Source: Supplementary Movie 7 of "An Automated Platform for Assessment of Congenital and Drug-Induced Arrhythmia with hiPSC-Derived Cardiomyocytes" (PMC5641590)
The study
The authors grow monolayers of cardiomyocytes made from human induced pluripotent stem cells in 384-well plates, and use a fluorescent voltage dye with automated microscopy and image analysis to measure action potentials and test drugs.

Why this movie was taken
It is one of a dose series, with an untreated well for comparison, for dofetilide, a blocker of the hERG potassium channel. Cells are from a healthy donor (iCell) and, by the legend, received 100 nM dofetilide, added about 5 min before imaging. Green is the membrane voltage dye VF2.1.Cl (brighter when the membrane depolarises). Blue is Hoechst in nuclei, taken as a single still image after the recording, so it cannot show movement. Single panel, 20x objective, 33 Hz for 20 s, played in real time; many frames in the file are repeats. No scale bar.

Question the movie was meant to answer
What do membrane voltage and cell movement do over time in cells given this dose of dofetilide?

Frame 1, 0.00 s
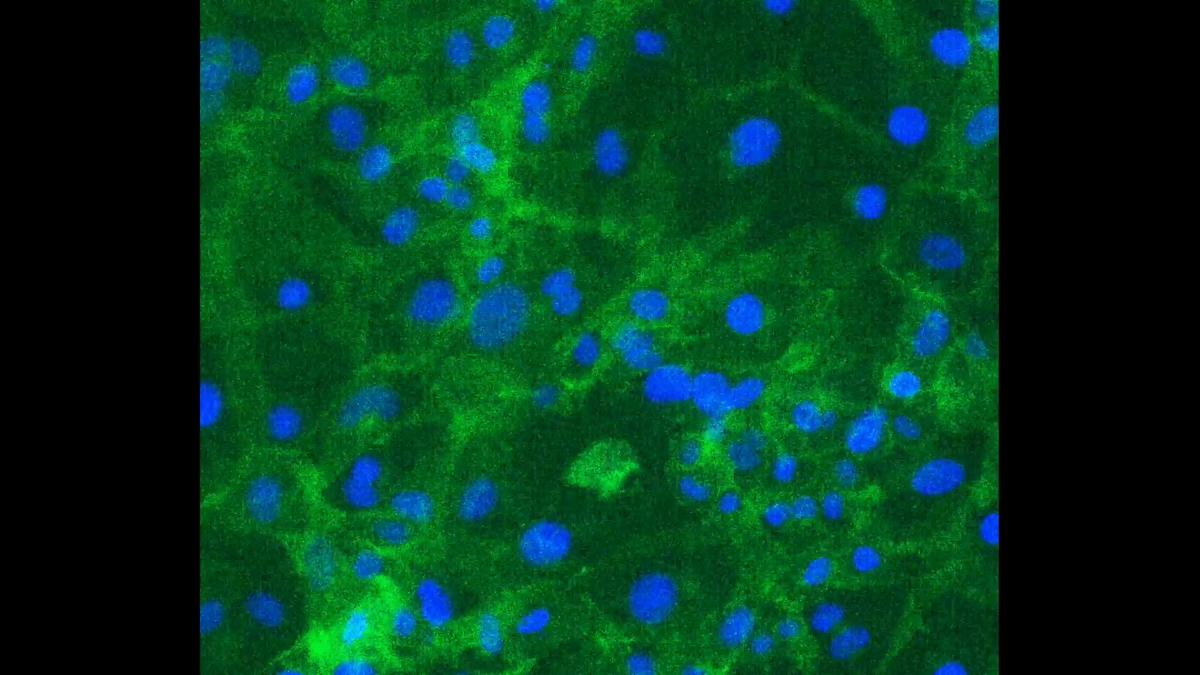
This is a confluent sheet of human iPSC-derived cardiomyocytes, which in such cultures usually beat spontaneously and are coupled by gap junctions, so an action potential started in a few cells sweeps the whole field. In these cells sodium current drives the upstroke, L-type calcium current holds the plateau and triggers the calcium release that drives contraction, and potassium currents, notably hERG (IKr), bring the membrane back to rest. Dofetilide blocks hERG, half-maximally at about 3 nM (PMC5573420), so 100 nM should block most of it. Repolarisation may then slow, with early afterdepolarisations as calcium current reactivates. Because IK1 is often weak in these cells, strong hERG block can also leave the whole membrane depolarised (PMC3396384). The movie tests this through VF2.1.Cl brightness and through movement of the sheet.

Here VF2.1.Cl outlines a continuous but uneven layer. The brighter ridges and clumps probably hold more stained membrane, through overlap, folding or uptake, because coupled neighbours should not differ so much in voltage. Nuclei range from small and crowded to large and oval, and some lie in touching pairs, which may be binucleate cells or close neighbours. The dim dye signal does not show that the sheet is at rest: the recordings from sister wells also open on a dim frame. Voltage has to be read from how brightness changes next.

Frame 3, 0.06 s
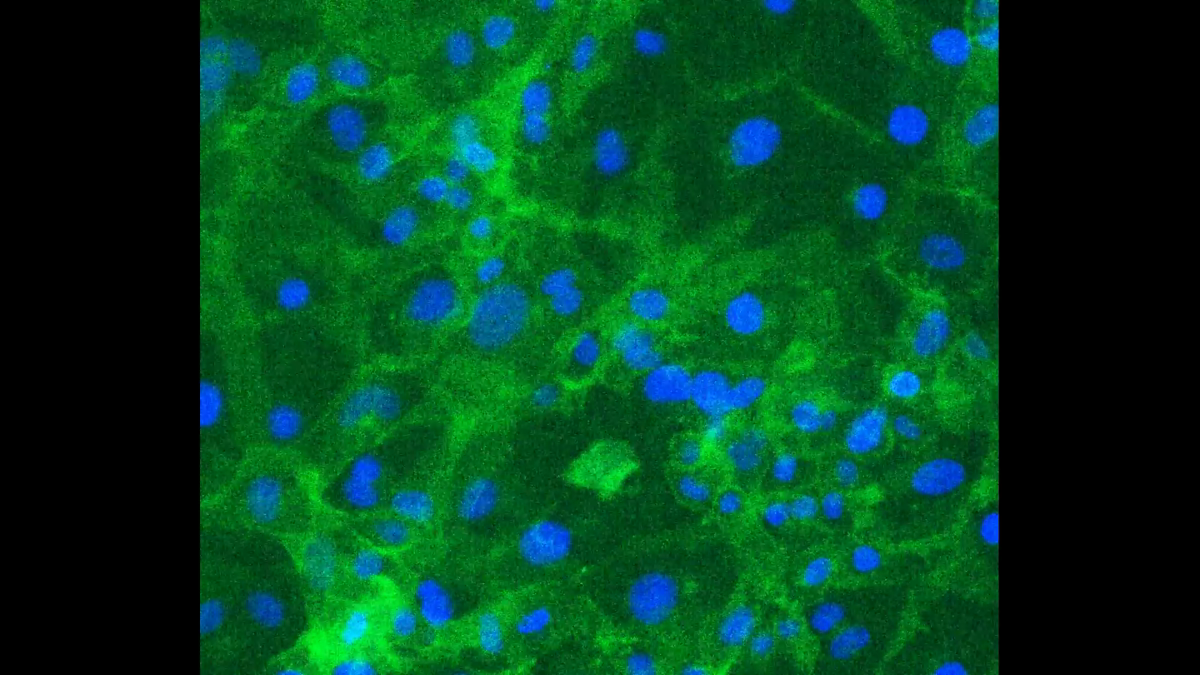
The sheet may be starting an action potential: VF2.1.Cl brightens by about 13% across the field within 0.06 s, most clearly along the ridges and in the broad cell areas between them, while the darkest patches change less. A rise this fast and widespread would fit inward sodium or calcium current shared through gap junctions. Conduction in similar cultures can cross a field this size within about one camera frame, so no travelling front need be resolved. The darkest patches may simply hold too little stained membrane to show the change.

The evidence is still weak. A dim, poorly encoded opening frame probably accounts for more than half of the gain, because sister wells brighten by about 8 to 9% at the same moment, even one whose voltage then stays flat. A real upstroke would supply only the remaining few per cent. The cell outlines show no clear displacement, as expected if contraction lags the upstroke while calcium is released. Dofetilide's effect cannot be judged yet, since hERG block acts mainly on repolarisation.

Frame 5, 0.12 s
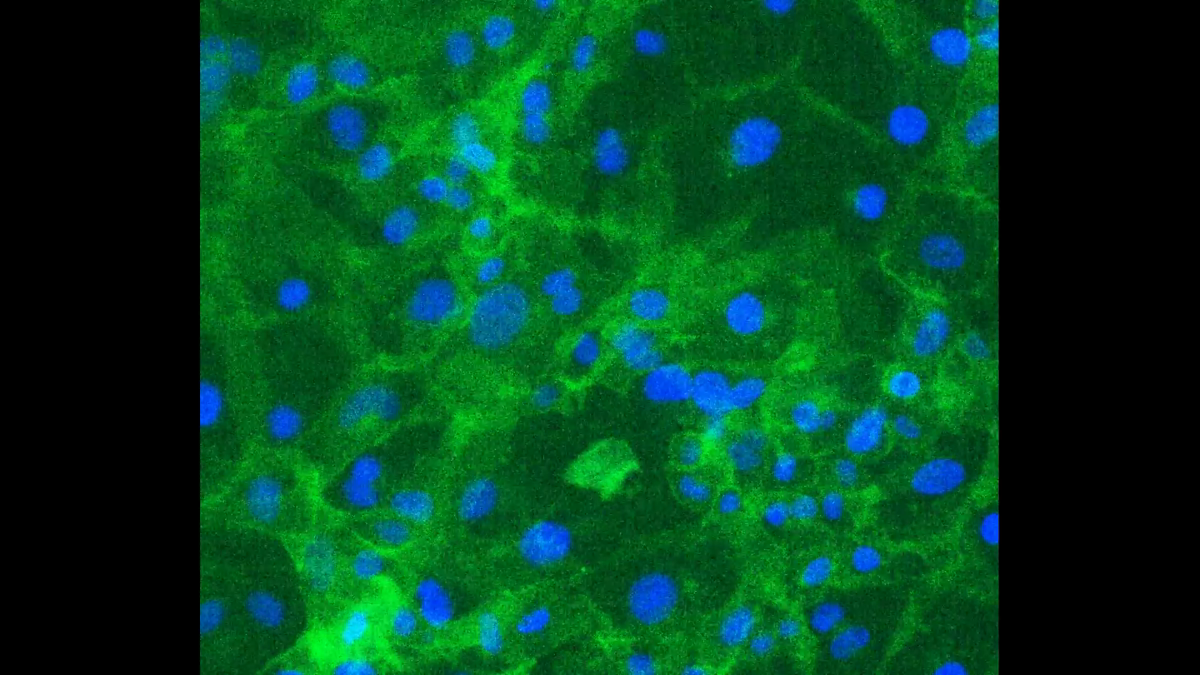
The sheet may be reaching the crest of a depolarisation. VF2.1.Cl climbs by a further 2% or so over these 0.06 s, in the ridges and in the flat cells between them, a smaller step than the one before. That order would fit an upstroke near its end, where inward calcium current comes into balance with potassium current. Membrane edges also become crisper and dark patches slightly darker, so image encoding is still settling and contributes an unknown share.

This keeps the suggestion of an upstroke alive without proving it, because a fall followed by another rise is needed to show that the cells are cycling. The borders and the bright, isolated patch of stained membrane in the dark central area hold their positions. Contraction usually follows the upstroke within tens of milliseconds, so shortening is either still to come or too small to see. Repolarisation has not yet been seen, and dofetilide's effect remains untested.

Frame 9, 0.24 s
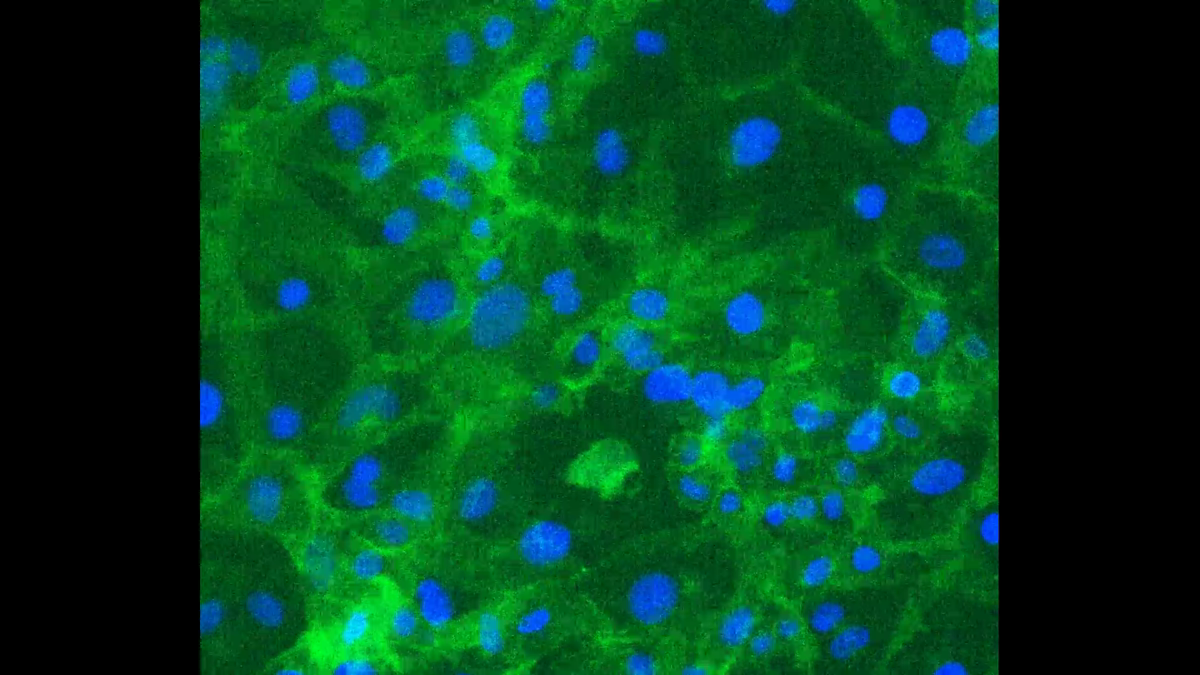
The sheet is probably beginning to repolarise: VF2.1.Cl dims by about 1.3% from 0.12 to 0.24 s, in the broad cell areas as well as along the ridges, with no obvious front between neighbours. A shared fall would fit gap-junction-coupled cells coming off the crest of a depolarisation together, as calcium current inactivates and outward potassium current gains the upper hand. With hERG presumably largely blocked, other potassium currents such as IKs and any unblocked hERG would have to do more of this work.

The speed of the fall cannot be read here. From about 0.18 s the recorded image is barely refreshed from frame to frame, as in the opening of the sister recordings, so a faster repolarisation would look slow. Early dye bleaching could also contribute; a later rise would support the voltage reading. Borders and the isolated stained patch barely shift, so no contraction is resolved, and action potential duration cannot yet be measured.

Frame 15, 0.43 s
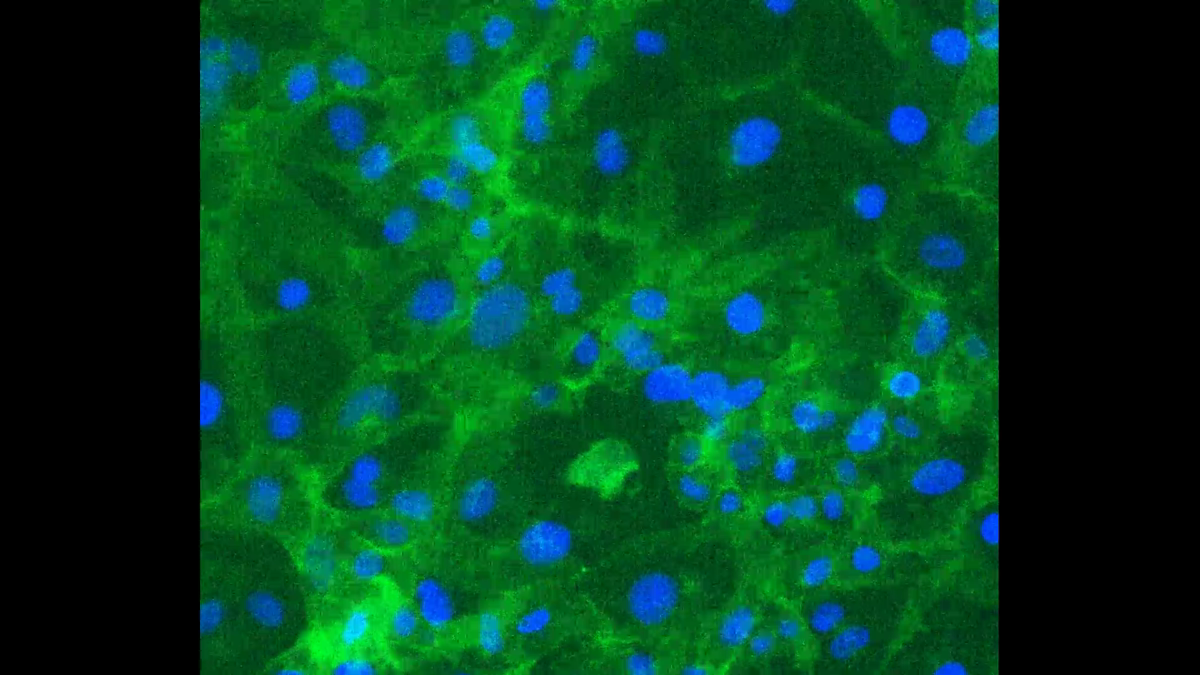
The sheet is probably still moving toward more negative voltage. VF2.1.Cl dims by about 1% over these 0.19 s, in the ridges and the flat cells alike, with no abrupt drop and no rebrightening. Taken at face value, a shallow, shared decline would fit slow repolarisation: hERG current normally grows as the membrane repolarises and speeds the last part of the fall, so blocking it should leave a drawn-out tail carried by IKs and IK1, the latter often small in iPSC-derived cardiomyocytes.

The face value cannot be trusted here. The image is hardly refreshed during most of this interval, so a quick fall, or a small early afterdepolarisation, would be blurred into the same gentle slope. The direction of change is therefore the only safe reading, and prolonged repolarisation is not shown. Cell borders and the isolated stained patch stay in place, so neither shortening nor relaxation is resolved. The next upstroke would show how bright the depolarised state is.

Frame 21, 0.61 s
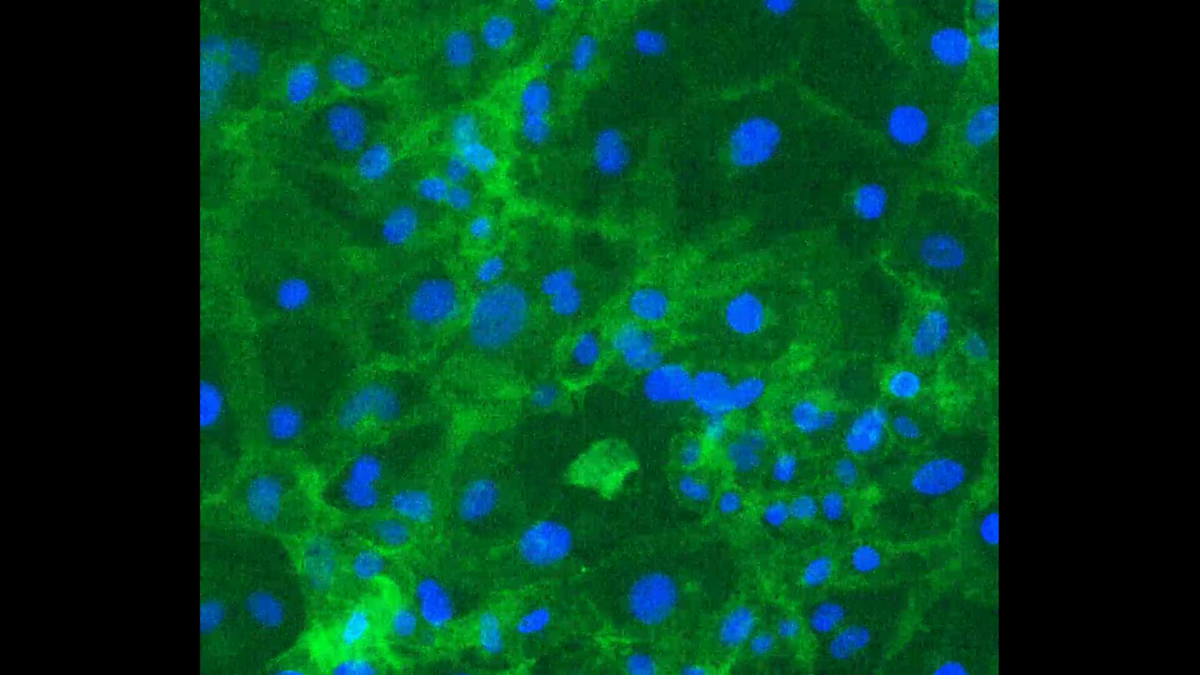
The sheet completes most of a repolarisation. VF2.1.Cl falls by a further 2.2% from 0.43 to 0.61 s, in the ridges and the flat cells together, and the fall slows at the end as the signal approaches its lowest level since the opening frame. A fall this shared would fit coupled cells sliding to the bottom of a voltage cycle, as calcium current stays inactivated and IKs, IK1 and whatever hERG current escapes the block carry charge out. Steady bleaching would not be expected to speed up and then level off, which favours real voltage.

The lowest level is not necessarily a normal resting potential. VF2.1.Cl reports change, not absolute voltage, and hERG block can leave these cells depolarised throughout. No early afterdepolarisation interrupts the fall. The isolated stained patch keeps its small hook, and the neighbouring borders stay in place, so no contraction or relaxation is resolved.

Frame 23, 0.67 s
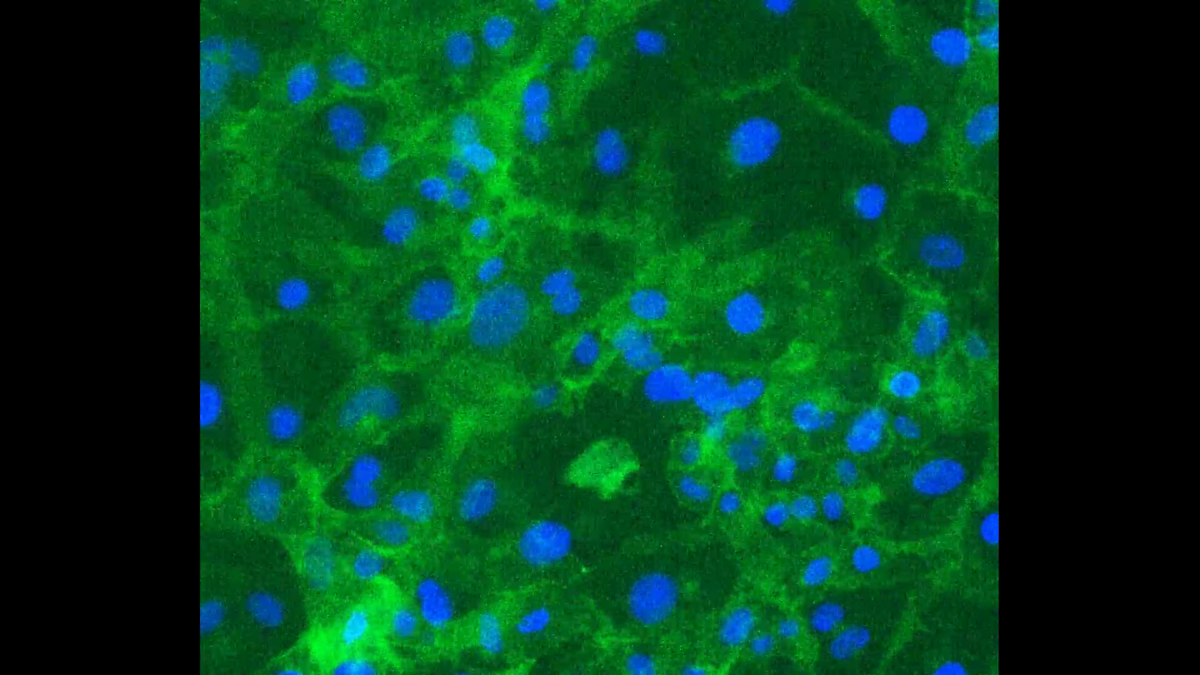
The sheet begins to depolarise again. VF2.1.Cl turns upward from its low at 0.61 s and gains about 1% over these 0.06 s, in the ridges, the flat cells and the crowded cluster of small nuclei. Fine grain and crisper membrane edges return at the same time, so part of the gain may come from the image refreshing, but a fall followed by a shared rise is what a new cycle should look like.

The pause at the bottom was very short, so the cells spent little or no time at a steady diastolic level before inward current outweighed potassium current once more. Pacemaker current could do this from a negative potential; calcium current reactivating at a still depolarised potential could do it too, and would then amount to an early afterdepolarisation. A rise this gentle at first fits either, and the crest is needed to judge its size. Cell borders, including those around the isolated stained patch, hold their positions, so no shortening is resolved.

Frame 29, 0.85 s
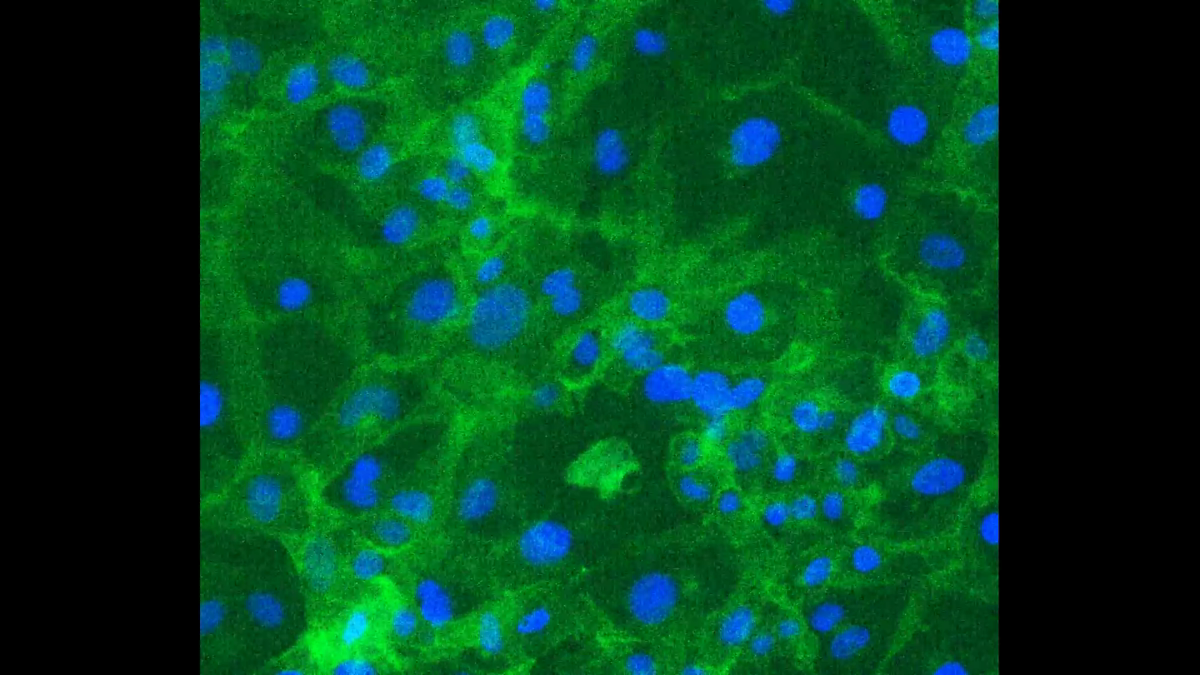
The sheet fires a small, synchronous depolarisation and starts to repolarise. VF2.1.Cl climbs by about 3.6% to a crest at about 0.73 s, then loses about 2% by 0.85 s, in ridges, flat cells and the crowded cluster together, with no travelling front. Whole-field timing this tight fits cells coupled by gap junctions. The rise from the low at 0.61 s takes roughly 0.1 s, slower than the nearly single-frame upstroke in the untreated well. That would fit calcium current doing most of the work, probably because many sodium channels are inactivated at a depolarised starting voltage.

The crest follows the one suspected near 0.12 s by about 0.6 s, so the sheet may be cycling quickly. The falling phase is prompt, with no long plateau, which is not the simple prolongation expected from hERG block. Borders and the hook of the isolated patch stay where they were, so no contraction accompanies this depolarisation visibly. The still nuclei say nothing about motion, since Hoechst is a single overlaid image.

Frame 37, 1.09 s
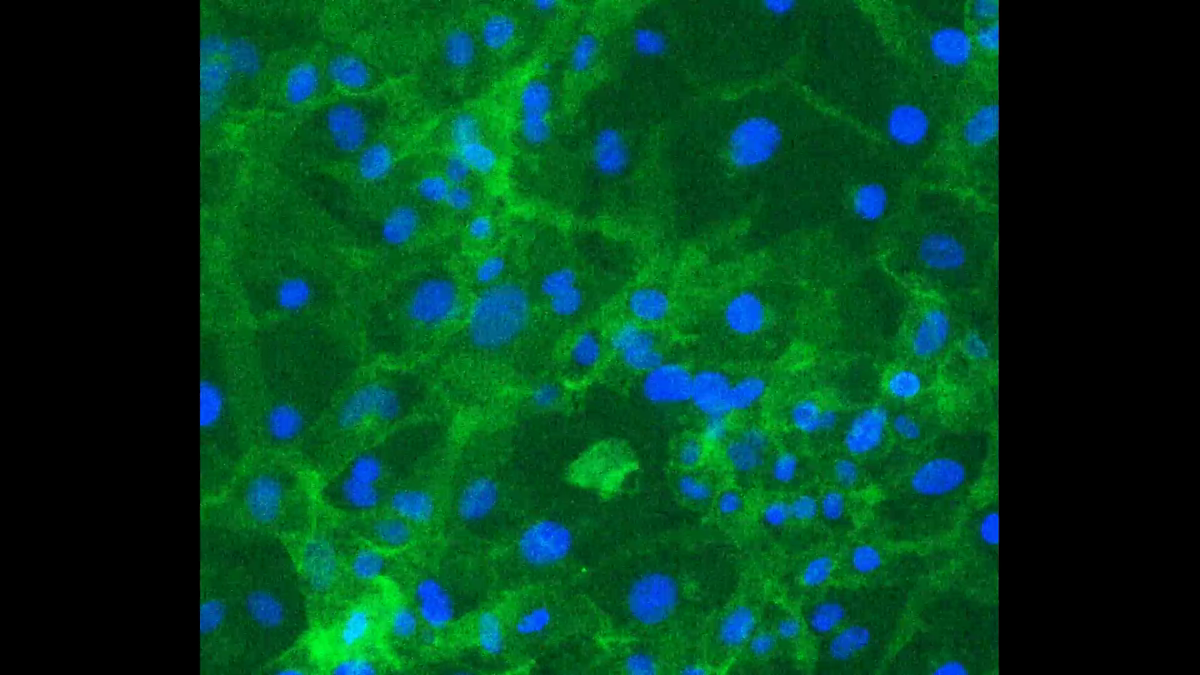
The sheet finishes repolarising. VF2.1.Cl falls by about 2.8% from 0.85 to 1.09 s across the flat cells and the ridges around the central nuclei, with no obvious front, and the fall slows as it nears the earlier low. That shared decline fits coupled cells sliding negative as calcium current wanes and IKs, IK1 and any unblocked hERG current carry charge out. Most of the descent from the 0.73 s crest is over within about 0.3 s, compared with about 0.55 s in the untreated well, whose action potentials hold a sloping plateau.

This depolarisation is therefore brief and triangular rather than prolonged, and its rise of about 5% is much smaller than the roughly 14% of the untreated well, although dye background limits that comparison. Small, short cycles would fit a membrane that starts from a depolarised level, where fewer sodium channels are available, but the dye gives no absolute voltage. The cells do not visibly contract or relax: major borders hold position, and the hook on the isolated patch is still present.

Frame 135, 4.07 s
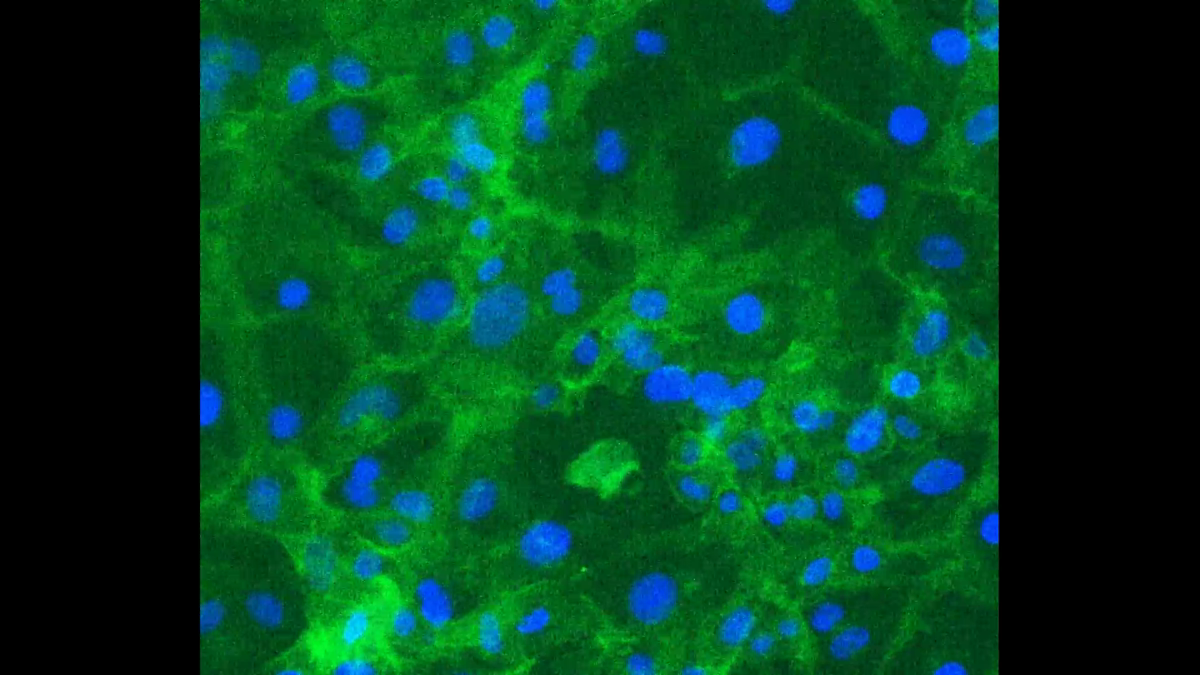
The sheet is cycling steadily. Since 1.09 s VF2.1.Cl has crested five times, at about 1.40, 2.00, 2.67, 3.28 and 3.88 s, and at 4.07 s it is partway down from the last crest. Intervals of about 0.63 s give roughly 95 depolarisations a minute, against about 37 in the untreated well. Each rises by about 5% and falls away in a triangle, with only a short pause before the next. This fits rapid small oscillations from a depolarised membrane, in which calcium current reactivates each time potassium current brings the voltage partway down. In other iPSC-derived cardiomyocytes, hERG block has depolarised the membrane and quickened spontaneous activity (PMC3396384), and 100 nM dofetilide greatly raised the contraction rate (PMC5573420). Fast pacemaking from a more negative level remains possible, because the dye has no voltage reference.

Ridges, flat cells and the crowded cluster brighten together, so the oscillation is shared across coupled cells. The membrane loop around the small central nucleus and the hook on the isolated patch keep their places, so contraction is not resolved.

